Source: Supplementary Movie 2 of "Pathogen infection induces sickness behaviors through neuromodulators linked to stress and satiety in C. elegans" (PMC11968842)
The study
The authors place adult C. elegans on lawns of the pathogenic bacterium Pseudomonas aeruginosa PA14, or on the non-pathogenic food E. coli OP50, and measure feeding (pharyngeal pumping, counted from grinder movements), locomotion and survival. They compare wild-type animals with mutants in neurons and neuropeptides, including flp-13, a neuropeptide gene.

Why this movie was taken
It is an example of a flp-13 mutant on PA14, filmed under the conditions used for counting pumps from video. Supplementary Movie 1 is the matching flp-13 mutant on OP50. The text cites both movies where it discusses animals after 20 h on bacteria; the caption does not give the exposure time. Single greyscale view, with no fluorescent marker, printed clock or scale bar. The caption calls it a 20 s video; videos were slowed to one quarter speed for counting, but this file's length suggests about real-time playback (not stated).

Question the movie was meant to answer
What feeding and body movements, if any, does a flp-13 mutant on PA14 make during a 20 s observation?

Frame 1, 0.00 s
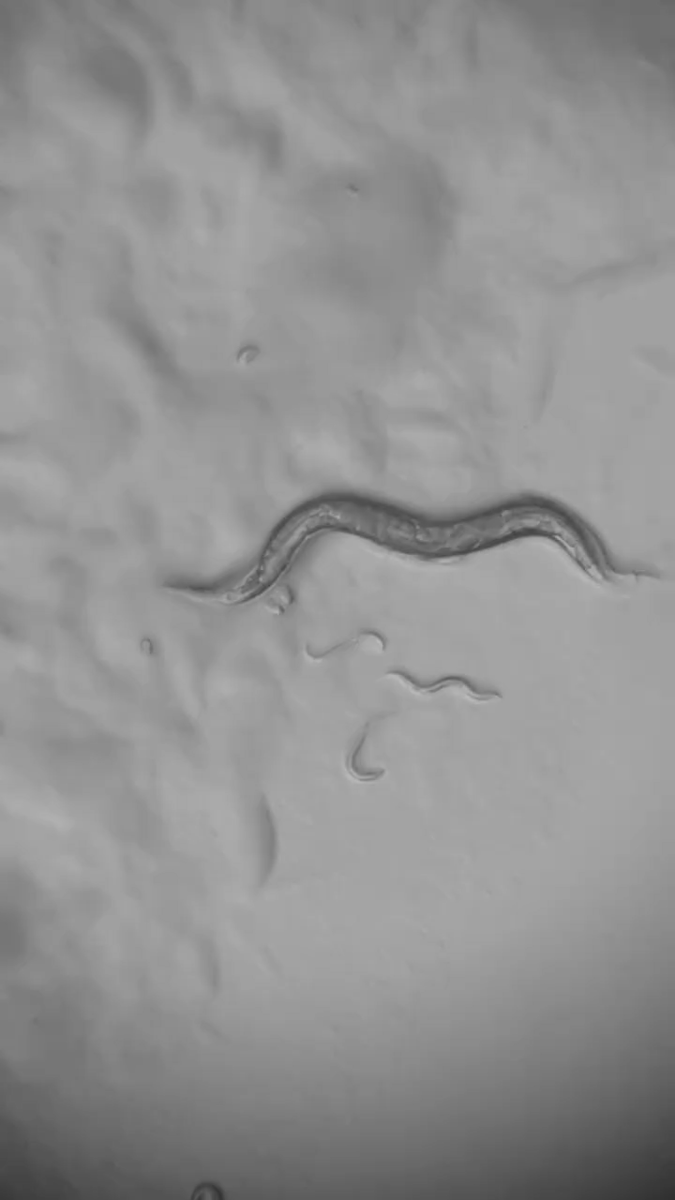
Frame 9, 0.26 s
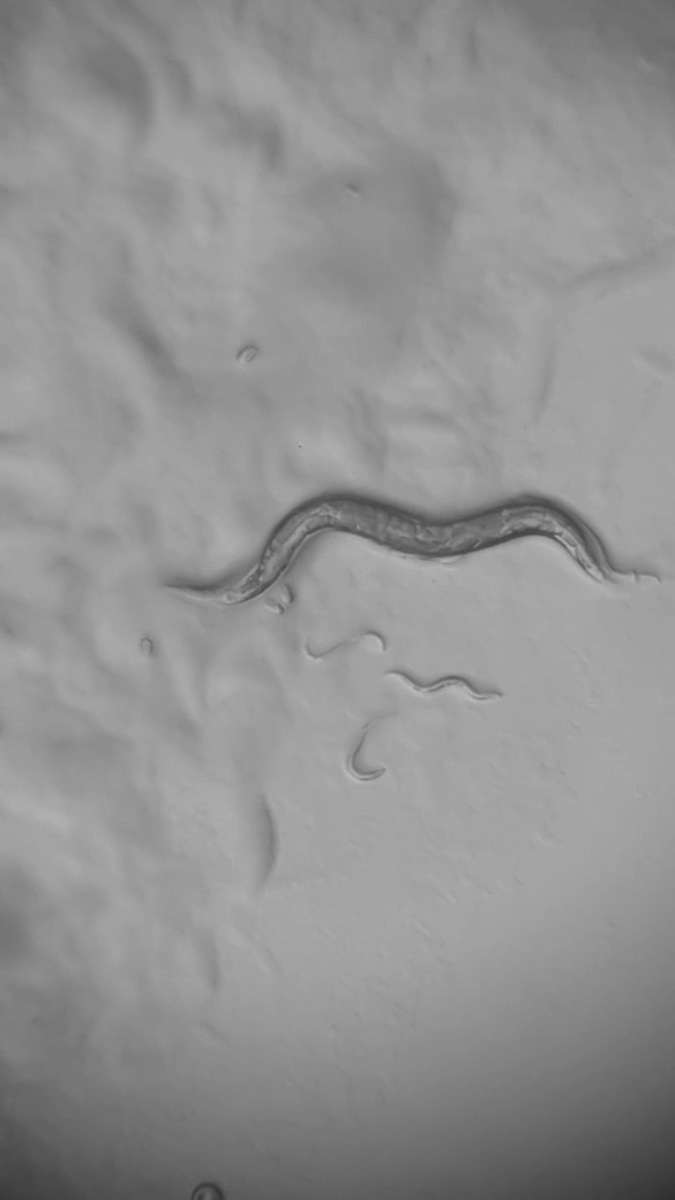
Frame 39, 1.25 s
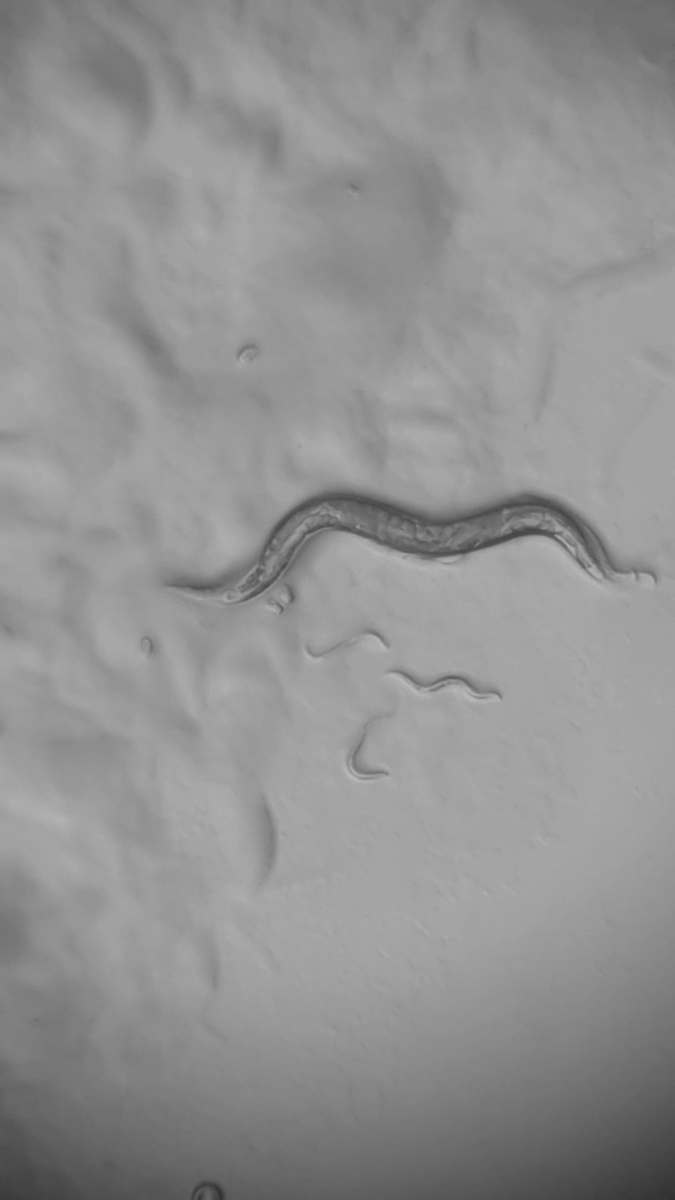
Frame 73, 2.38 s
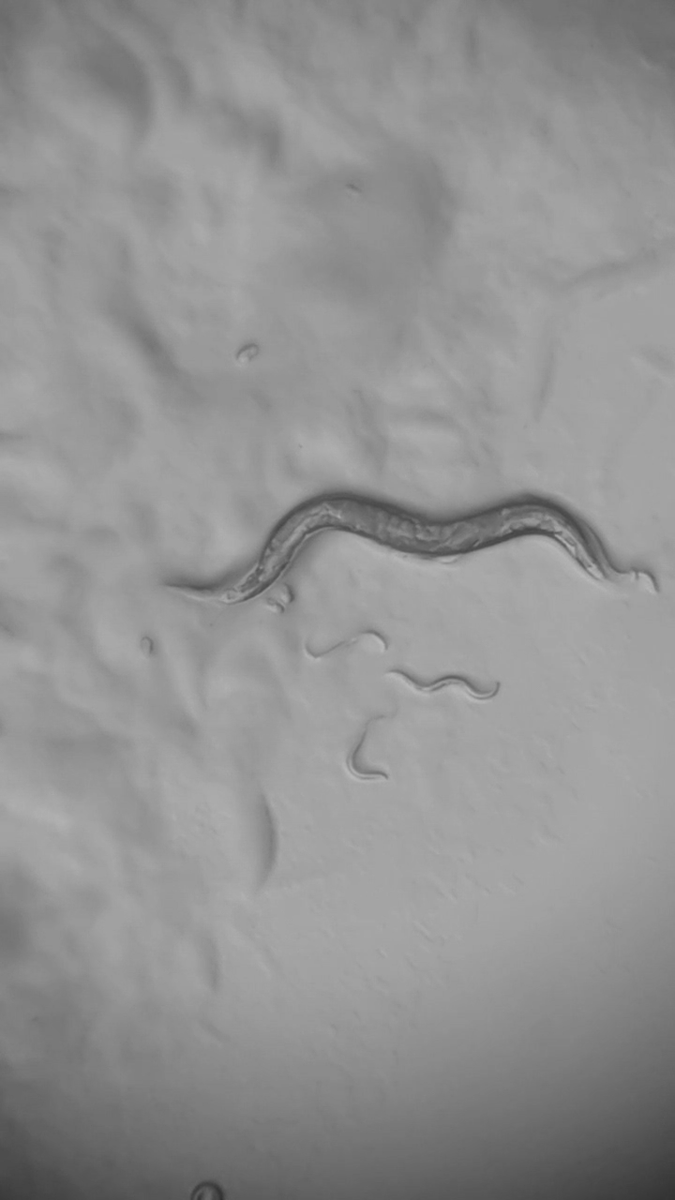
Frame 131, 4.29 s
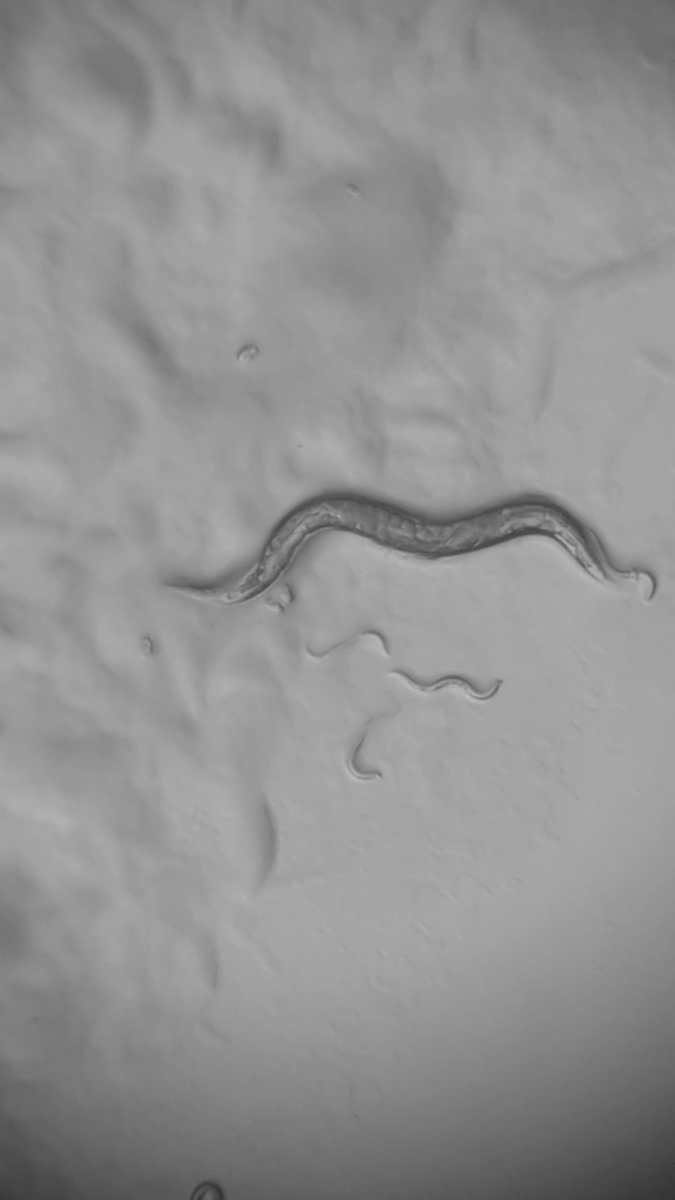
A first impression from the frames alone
A mobile larva-like body slides out, in and out again at one end of a motionless adult. Seen: a thin structure hooks, straightens, shortens, re-hooks and finally reaches out of view with at least twice its starting free length, while the adult trunk stays fixed. An adult tip could not lengthen this way without the trunk moving. Inference: it is a separate larva, either held along the adult's outside by its liquid film or leaving the adult's body. The second option would mean matricidal hatching, known in C. elegans under starvation and other stress. It would make the adult's stillness terminal and not sleep-like, which changes how this clip can be used as a behaviour example.

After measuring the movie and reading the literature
Young larva slides along a motionless adult worm
In the one clip of an infected worm, the moving "tip" of the still adult is a separate larva-sized animal sliding forwards, backwards and forwards along the edge of the adult's head; whether it lies outside the adult or under its skin could not be settled, but outside is more likely.

Two things could not be tested: whether the larva is outside the adult or under its cuticle, and whether the adult is alive. That needs higher magnification, longer filming and a touch test. Everything here is one adult in one movie.

The reader saw a thin hooked structure slide out, in and out at one end of a motionless adult. The pixels bear this out. Past a nearly fixed mark at the head end, the visible part grows from 24 to 46 px in about 6 s, is back to 24 px at 13.7 s and reaches 60 px at 18.5 s before leaving the frame. All seven trunk patches stay within 0.5 px, and the file has no jumps.

The decisive evidence is behind the mark. A rear end slides along the adult's upper edge in step with the free part (r = 0.93 over 33 frames; best of 30 shifted controls 0.42). The two lengths sum to 123 +/- 3 px; a free larva nearby is 122 px. So this is a separate body of larval length, not an adult tip. Limits: the tips were read by hand because automatic tracing broke down, step-to-step agreement is only 0.55, and the rear detector gives r of 0.90 or more in 5 of 9 settings, failing where it meets the adult's own edge.

A second body of similar length probably lies along the lower edge, with a knob drifting about 23 px. A third, weaker motion is on the upper edge.

Is a larva leaving the mother? Evidence leans against it. The adult's dark edge moves at most 1.5 px whether the larva is there or gone, and the larva lies outside that edge. The interior moves no more than background, although a weak larval signal would be missed. The drifting knob does not fit an exit at the vulva. On the other side, the head larva always passes one near-fixed mark, and the lower-edge motion sits at the contour itself. I put outside at about 85% and internal hatching at about 12%.

The paper does not report or plot this (text; Figs 1-4, S1 and S6). Its 20 h on the plate makes hatched progeny likely, and S6 shows that many quiescent flp-13 animals recover, though that says nothing about this one. The nearest paper opened, PMC7229185, shows larvae inside the mother, which is not seen here. What is left is a probably ordinary event and a caution: movement at the edge of a still adult may belong to its neighbours. The single control movie, a crawling adult with no larvae seen, cannot test it.

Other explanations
1) Matricidal hatching with larvae leaving the adult: about 12%. For: still adult, pinned exit mark, several bodies at its edges. Against: no interior motion seen, adult dark edge not displaced, drifting knob. The interior test has limits: a planted larval signal raises mean SD from 1.65 to 3.20 at full strength but only to 1.90 at 0.3 and 1.78 at 0.2, so weak or still larvae are not excluded. 2) Adult nose or tail moving: under 3%. Against: rear end slides and total length is conserved. 3) Larva passing through an old cuticle or slime tube at the nose: about 5%, a variant of the outside reading; cannot tell. 4) Drift, splice or compression: excluded.

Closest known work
PMC7229185 (opened, passages): nearest; violacein makes mothers retain eggs, hatch larvae inside and die as a 'bag of worms' which the larvae later break open. Same: larvae with a stricken mother. Differs: larvae demonstrably inside, different bacterial factor. PMC13340241 (opened, first part): commensals raise internal hatching in late adulthood, and it cites about 59% early-adult internal hatching on pathogens; no match for PA14. PMC7252242 (opened, passages): corpses affect dauer exit; no sliding larvae. PMC8354456 and PMC4445038 (abstracts only): starved L1s aggregate with each other. Left as new: only this single, probably incidental, sight of a larva sliding along a still adult, which the searches did not find described.

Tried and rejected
Automatic skeleton length failed after about 12.5 s (overall r = 0.37, rank 0.52) and was replaced by path tracing to hand-read tips. The rear detector works at line offsets 4-5 px and fails at 3 px, where it meets the adult's own edge. The knob as a larva at the vulva was put second because it drifts. The lower-edge detector missed columns, so that second body is likely, not proved. My first report misnamed the kymograph call (it is) and gave 0.24 as the lowest interior residual; with the head interior it is 0.21.

